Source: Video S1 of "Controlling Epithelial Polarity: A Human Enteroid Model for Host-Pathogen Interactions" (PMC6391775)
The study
The authors grow human enteroids, hollow epithelial spheroids derived from intestinal tissue (ileum unless otherwise stated), and test how extracellular matrix proteins affect which side of the epithelium faces outward. Enteroids grown inside basement membrane extract (BME) normally have their basal surface outward and their apical surface facing an enclosed central lumen.

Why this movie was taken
To follow single live enteroids under two matrix conditions. Left, labelled "BME-embedded Basal-Out Enteroid": kept inside a BME dome. Right, labelled "Immobilized Apical-Out Enteroid" (the authors' name for this preparation): freed from BME with EDTA, then re-seeded on a thin BME layer, to which it adheres, and covered with medium. Small drawings above each panel show the set-up. Transmitted-light DIC, 10x objective, 37°C; greyscale, no fluorescent marker. One image every 30 min; the printed clock runs from 2.0 to 18.5 h in the usable frames. What time zero marks is not stated; no scale bar is visible in the frames supplied.

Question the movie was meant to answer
How do the shape and organisation of an enteroid behave over time in each matrix condition?

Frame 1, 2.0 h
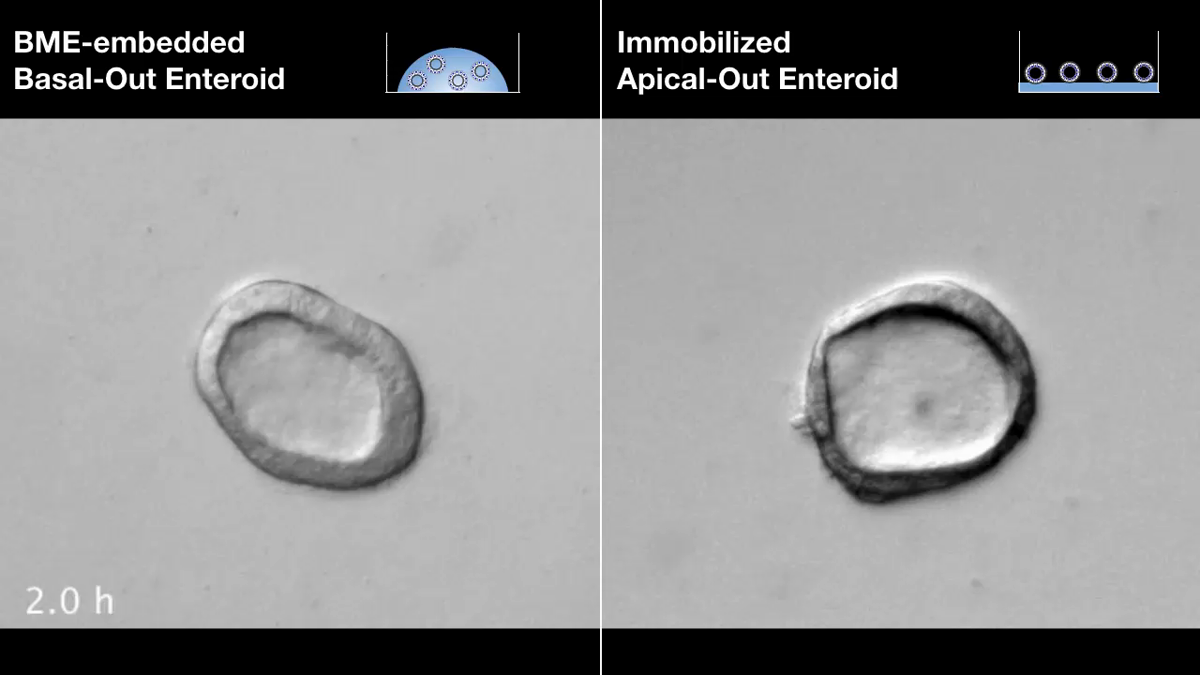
Each enteroid is a single-layered epithelium of human intestinal cells closed around a fluid-filled lumen. In BME, basal integrins bind laminin and collagen on the outside and help fix the polarity axis. The brush border then faces inward, while tight junctions seal the cells together and ion transport draws water into the lumen and keeps it inflated. EDTA removes that surrounding matrix and, by chelating calcium, can also loosen cadherin junctions. The experiment asks what the sheet does when most of its basal surface meets medium and matrix lies only beneath it.

At 2.0 h both enteroids are still hollow, with a continuous wall around one large lumen. The embedded one has a smooth oval outline and a fairly even wall, as expected of a sealed, pressurised cyst supported on all sides. The freed one also still encloses a lumen, so despite its label it shows no sign yet of having turned inside out. DIC cannot show which surface is apical, but its outer face is probably still basal. Its wall is uneven, thinned and flattened along one side, where a small tuft protrudes. That could be shed cells, leftover matrix or a weak spot in the epithelium; one frame cannot tell.

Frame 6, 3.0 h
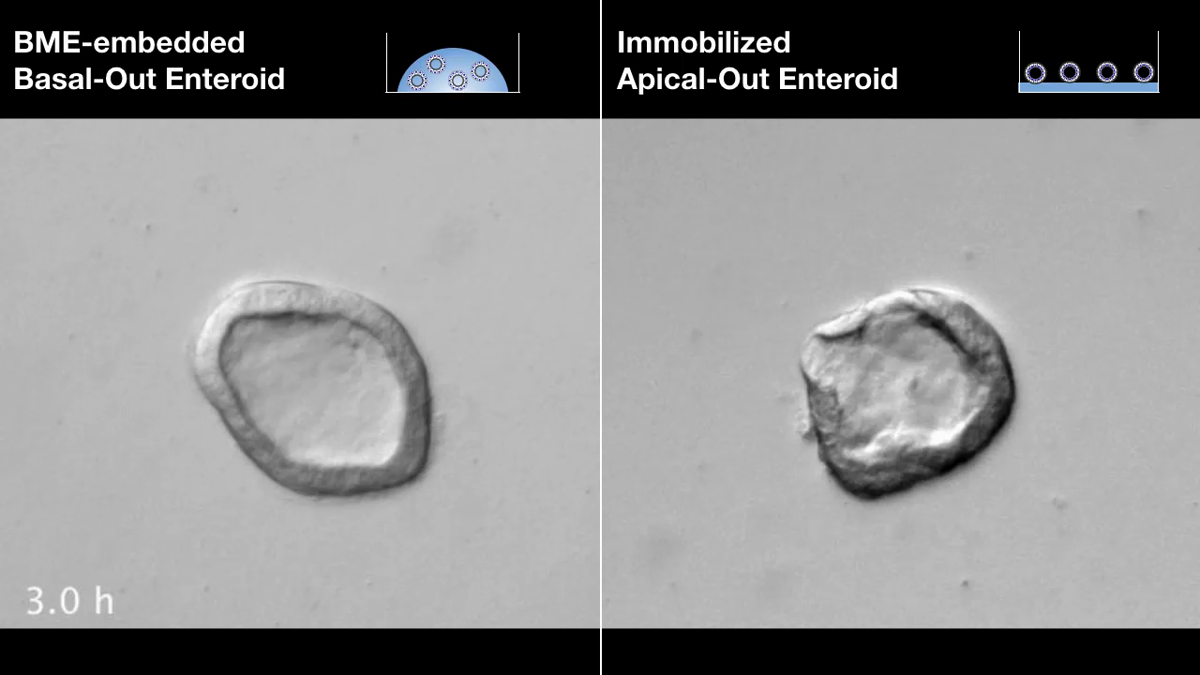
The freed enteroid is losing lumen pressure and its epithelium is recoiling. At 2.5 h the lumen was still open, but the wall had thinned to almost nothing at the corner just beyond the tuft, and the flattened side bowed inward. By 3.0 h that corner is notched, the cyst has lost about a fifth of its projected area, the wall looks thicker and crumpled, and the lumen has shrunk. A drop this large within one 30-min interval suggests that fluid escaped through a breach at the thin corner, letting actomyosin tension shorten the stretched sheet and make its cells taller. Leakage through junctions loosened by EDTA could also deflate it, and DIC does not resolve an actual hole: a pale film still spans the corner. A breach could give the sheet an edge to turn out through, but no eversion is visible yet.

The embedded enteroid is inflating. Its lumen widens by nearly a fifth in projected area while its outline grows only about 5% and becomes more angular, so the wall is being stretched thinner. This fits an intact seal with continuing fluid secretion.

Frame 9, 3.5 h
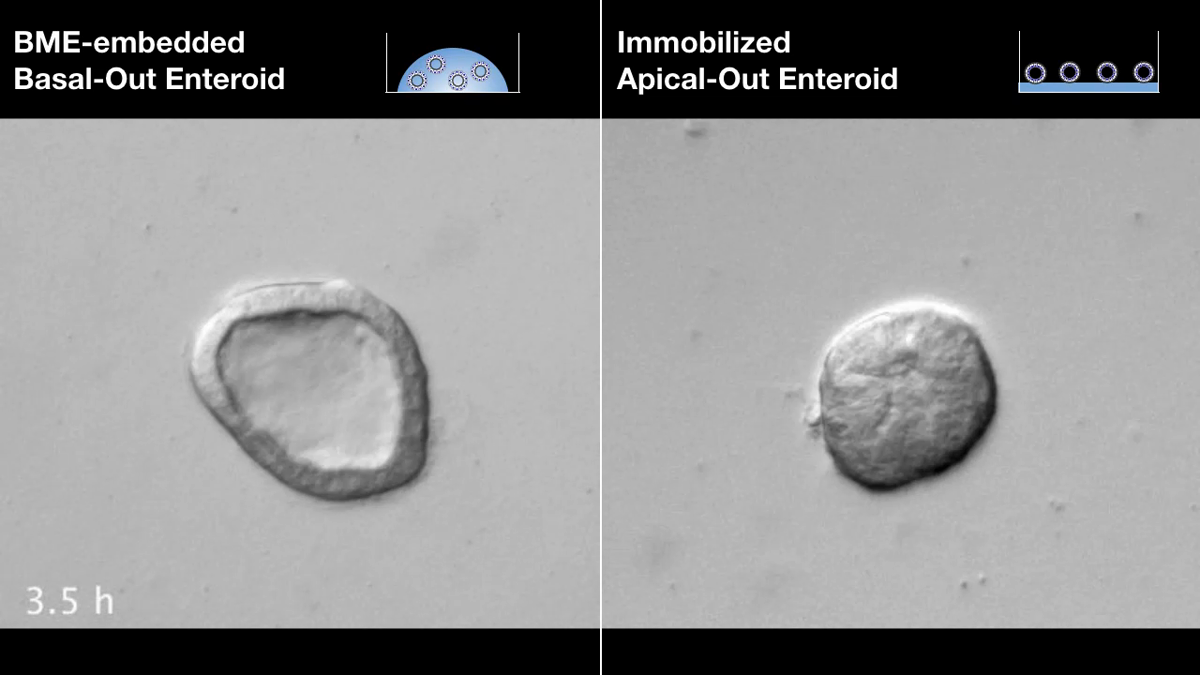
The freed enteroid has lost its visible lumen and packed its epithelium into a compact ball with about two-thirds of the profile it had at 2.5 h. Between 3.0 and 3.5 h the notched wall gives way to a rounded mass with creases converging near its middle. Such speed fits mechanical collapse: fluid drains while actomyosin contraction and cell-cell adhesion draw the sheet together. In MDCK cysts, breaking cell-cell contacts locally also collapses the lumen rapidly, and eversion follows as a separate collective migration that needs laminin-binding α6β4 integrin (PMC13405224). Collapse alone therefore need not mean that the sheet has turned out.

Two arrangements could give this ball. The cyst may simply have deflated, pressing its apical faces together inside, or the sheet may have rolled outward through the suspected breach, bringing basal faces together. The decisive movement fell between images. The tuft stays outside on the same flank, so that patch may not have turned inward, unless the tuft is held by the matrix below.

The embedded enteroid keeps its open lumen and continuous wall, so its seal evidently holds. A small bright bump first appears on its upper shoulder.

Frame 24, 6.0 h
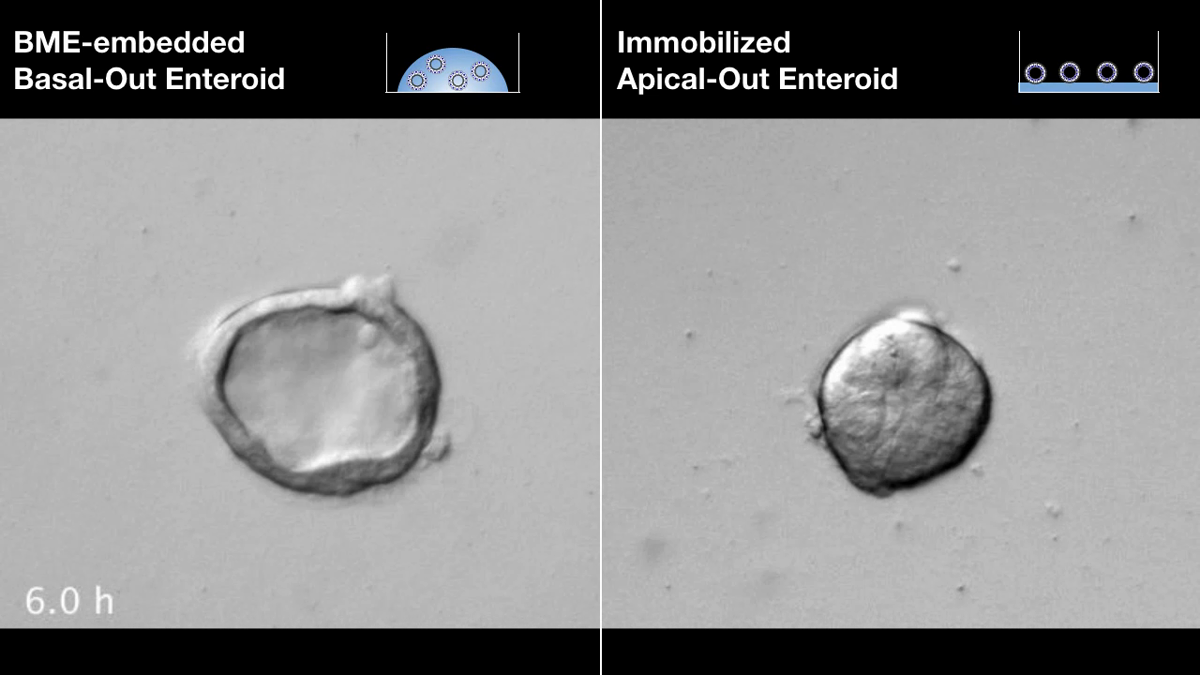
The embedded enteroid is still sealed, but its epithelium is now under uneven strain. Its lumen rounds out and widens by about a tenth while much of the wall thins, with almost no change in overall size. Continued fluid secretion stretching and flattening the cells would explain this. The bump first seen on the upper shoulder at 3.5 h grows into a knob and is lobed by 6.0 h. A rounded body sits on the luminal side beneath it from 5.0 h, and at 6.0 h another clump appears outside the wall farther round the same side. The inner body could be a cell shed apically, as is usual in intestine. The outer knob and clump could be blebs or basally extruded cells held by the gel, or wall squeezed through a weak spot in the matrix.

The freed enteroid stays compact and re-forms no visible lumen. Its profile shrinks by about a tenth and its margin becomes smoother, probably as adhesion and cortical tension tighten the ball, though a focus shift between 4.5 and 5.0 h may sharpen its edge. Creases and the flank tuft persist, so inward collapse and eversion both remain possible.

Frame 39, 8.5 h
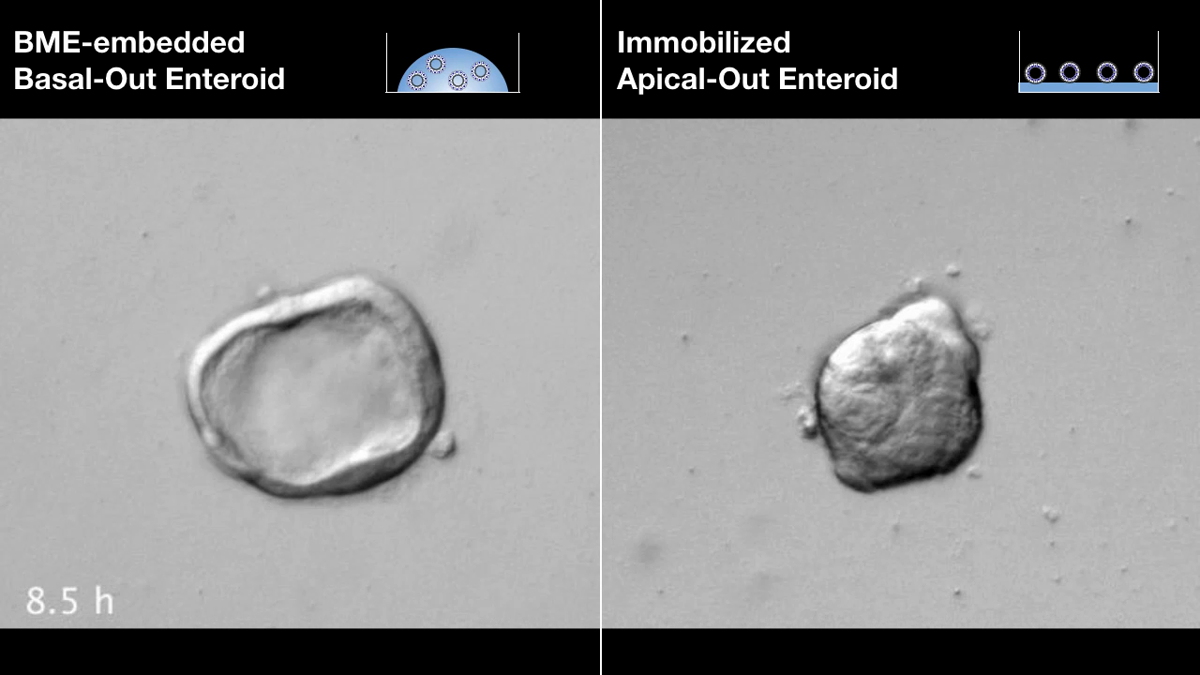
The freed enteroid is remodelling rather than staying a tight ball. A small cap just visible above its margin at 6.0 h draws up into a peak by 7.0 h, and by 8.5 h this is a rounded lobe partly set off from the main body by a groove. The rest becomes more angular and coarsely textured. Uneven actomyosin tension, or cells rearranging and pulling on the matrix below, could do this. The lobe could also be cells being extruded or part of the sheet turning outward. It rises about a quarter-turn round the margin from the corner that notched at 3.0 h, while the tuft keeps its place, so an eversion here would not be opening at the suspected breach as seen in this view. No lumen reopens, and polarity remains unresolved.

The embedded enteroid inflates. Its outline grows by about a tenth and its lumen by about a fifth in projected area, as continuing secretion with stretching or added cells would cause. The shoulder knob and luminal body are not visible at 6.5 h, but the shoulder points outward again at 7.0–7.5 h before rounding off. Local blebbing or bulging, loose cells leaving focus, or a small focus shift could each explain that. The body farther round the wall stays beside it, as a cell trapped by the gel would.

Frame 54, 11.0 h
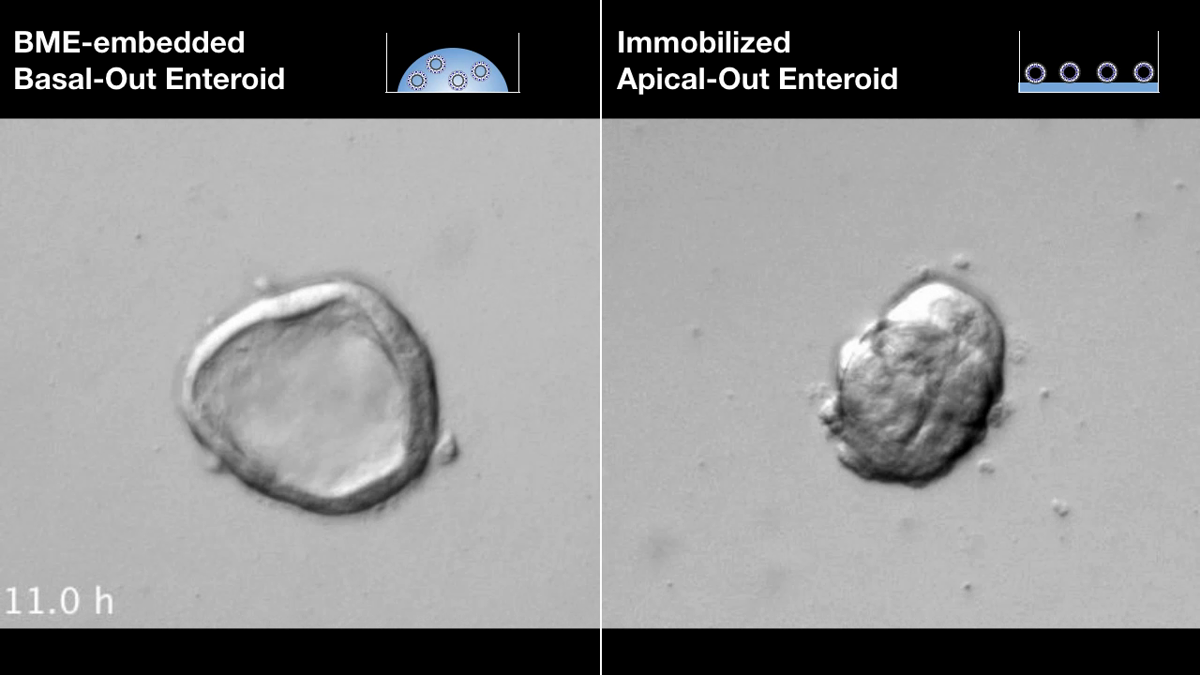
The freed enteroid is refolding its epithelium on a large scale. The lobe pushes up further by 9.5 h, then broadens and becomes continuous with a band of tissue down one flank. A furrow between this band and the rest of the body appears at about 9.5 h, is sharpest near 10.5 h and persists at 11.0 h, while the angular base rounds off. Because the lobe stays attached and joins a long fold, extruded cells now look a less likely explanation for it. A cohesive sheet is probably buckling or sliding over itself, driven by actomyosin tension and cell-cell adhesion. The furrow could be the rim of a sheet still rolling outward, or just a crease in a collapsed cyst. A small bleb at the base, clearest at 10.0 h, is gone by 11.0 h. No lumen reopens.

The embedded enteroid keeps its sealed lumen and becomes more triangular without collapsing. Its wall thickens along one side and evens out below, suggesting that cells are redistributing tension within an intact, matrix-supported epithelium.

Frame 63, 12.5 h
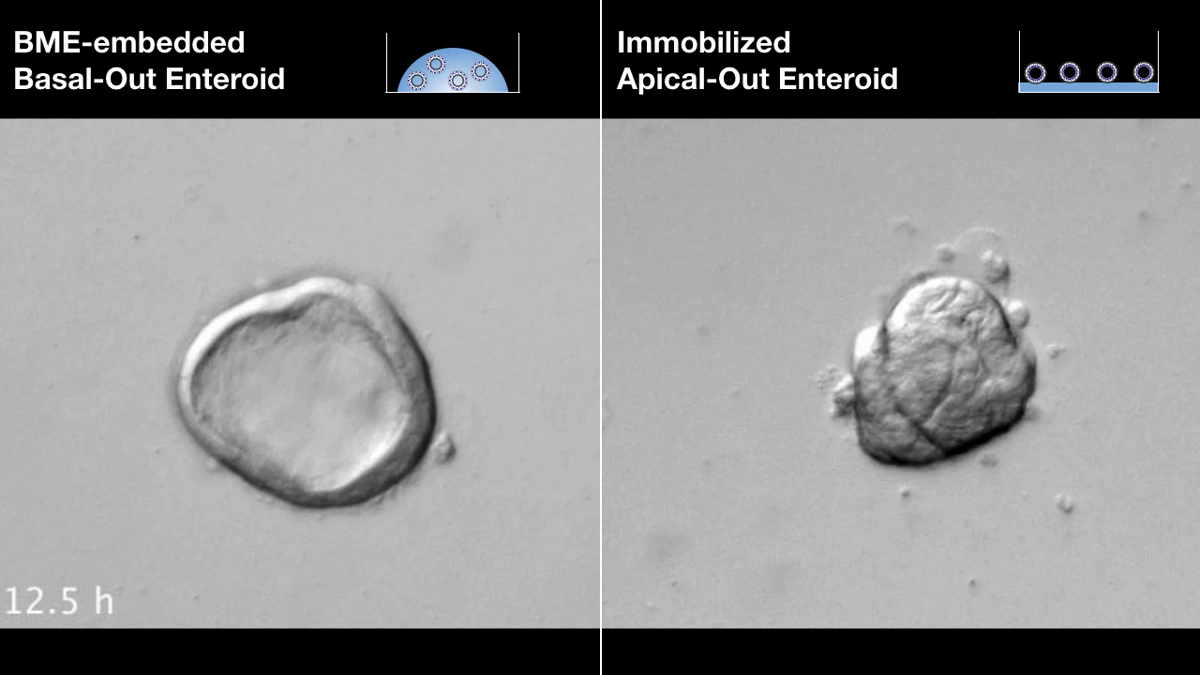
The freed enteroid is still refolding, and tissue on the lobe side keeps gaining on the original flank. The strip of flank left exposed between the lobe's groove and the tuft side narrows by about a fifth, while the diagonal crease across the base becomes obvious by 12.0 h and the body broadens into a blunt triangle. A sheet rolling out from the lobe and covering the older surface would narrow the strip this way; a collapsed ball buckling and pulling its folds together could too, and the several curved creases do not yet form one continuous rim. The whole body also shifts toward the lobe, farther than specks around it do, so it is probably rolling or crawling on its matrix.

By 12.0 h rounded bodies and a thin, pale vesicle gather on the upper shoulder, and by 12.5 h some stand clear of the epithelium. They are probably extruded or dying cells, one perhaps swollen into a bleb. Canine apical-out organoids also release much debris into the medium, probably extruded dying cells (PMC10849783). Damaged cells or expelled luminal debris would look similar, so polarity stays unproven.

The embedded enteroid keeps its open lumen and continuous wall. Its upper wall dips slightly inward without loss of the seal.

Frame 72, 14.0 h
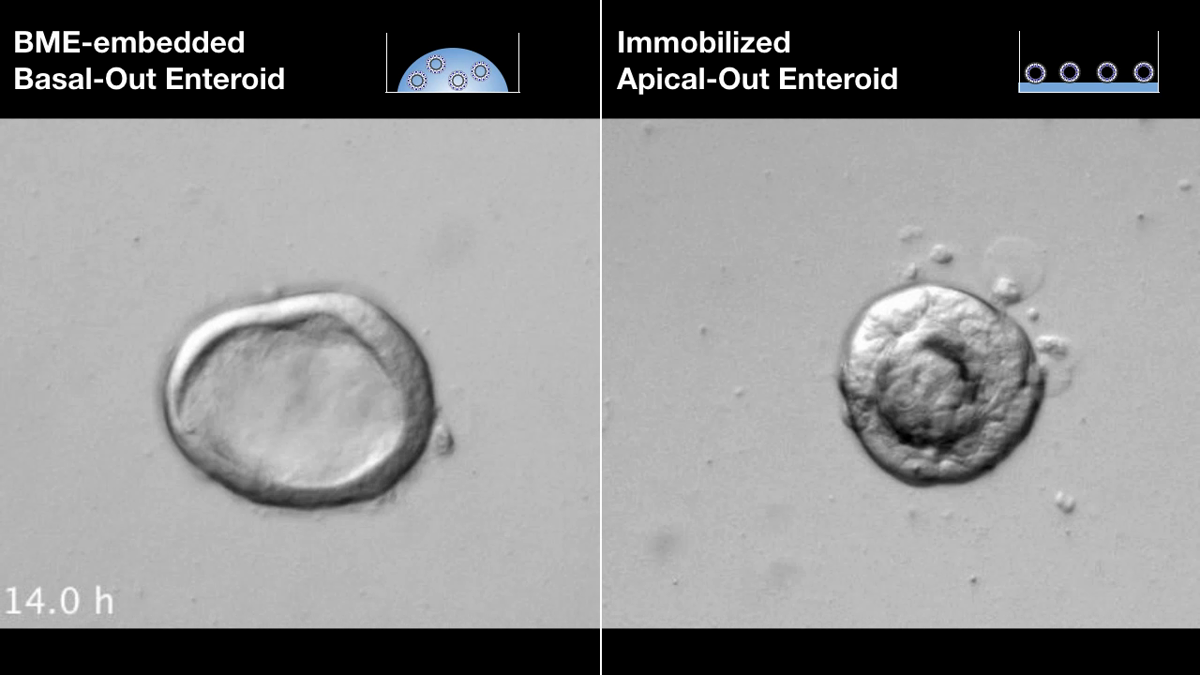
The freed enteroid reorganises from a folded mass into a round epithelial ring around a core. By 13.0 h a circular margin has formed in front of the older tissue, which shows outside it on both sides. The remaining strip of original flank, with the tuft, narrows to about half its 12.5 h width by 13.5 h and is no longer distinct by 14.0 h. Radial lines near the margin are probably borders between columnar cells. By 14.0 h a deep crescent-shaped cleft partly separates a thick collar from a central mass, and the profile has jumped by about a tenth in 30 min. Epithelium rolling outward over tissue not yet turned would give a single circular margin that covers the old flank. A fixed apical-out enteroid in another movie from this study has a similar plan: one layer of columnar cells with actin-rich surfaces outward, around a packed core without a lumen. A small lumen reopening, or an inward fold, could look similar here, and a focus shift could sharpen the cleft.

Specks on all sides begin creeping toward the enteroid, by less than 1% of their distance per hour, as if it were starting to pull on its matrix. A second vesicle and body appear, so shedding or blebbing apparently continues.

The embedded enteroid relaxes into a smoother oval with its lumen open.

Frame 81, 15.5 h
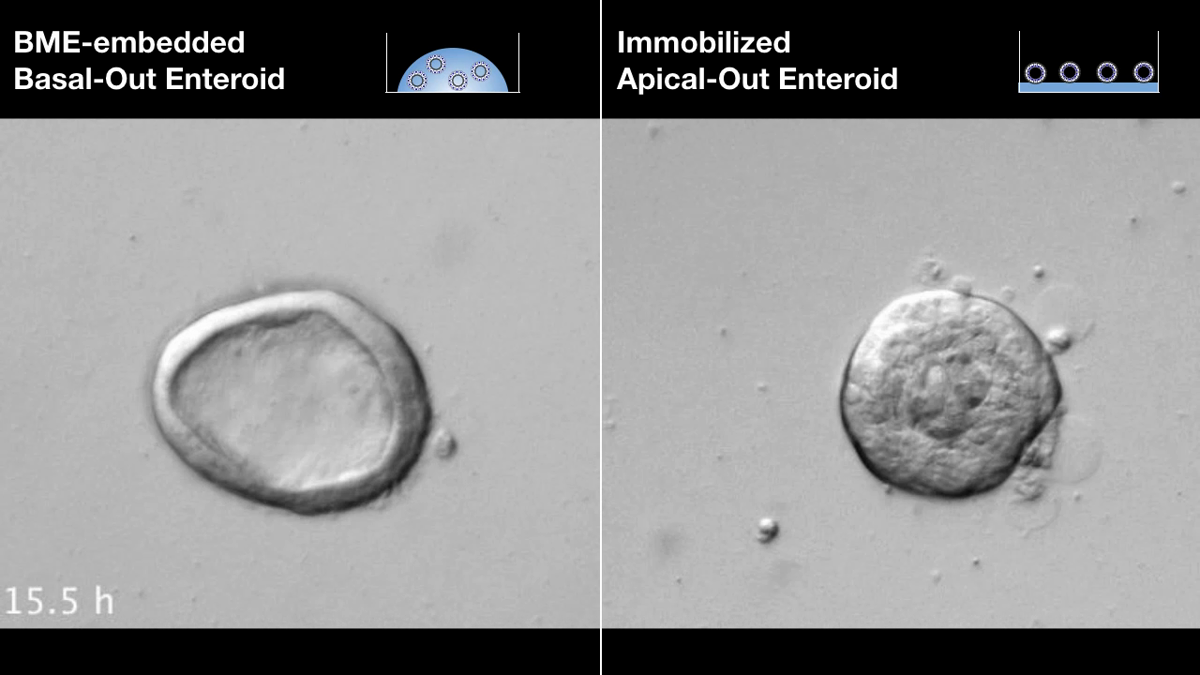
The freed enteroid broadens into a nearly round, cohesive ball while keeping a core. Its profile grows by about an eighth. The exposed core is somewhat smaller and the cleft shallower by 15.0 h, and by 15.5 h the boundary has broken into an irregular central patch of similar extent. A rim rolling out over the remaining tissue, driven by actomyosin tension and adhesion, would narrow the core and raise the share of collar, but the patch shows that it has not closed. A lumen reopening by secretion is less likely, since it should have widened. An inward fold pressed shut remains possible, focus may have softened the cleft, and apical identity is still unproven.

Specks on all sides now move toward the enteroid at roughly 2.5% of their distance per hour, while those around the embedded one do not converge. The freed enteroid is therefore probably gathering its thin matrix layer through cells that still adhere to it, although the gel could also be shrinking on its own.

Rounded bodies and pale vesicles gather at a notch on the lower flank, so shedding or blebbing probably continues there.

The embedded enteroid loses its upper-wall dip and becomes egg-shaped, its wall thicker toward the narrower end. The lumen stays open, so the seal holds.

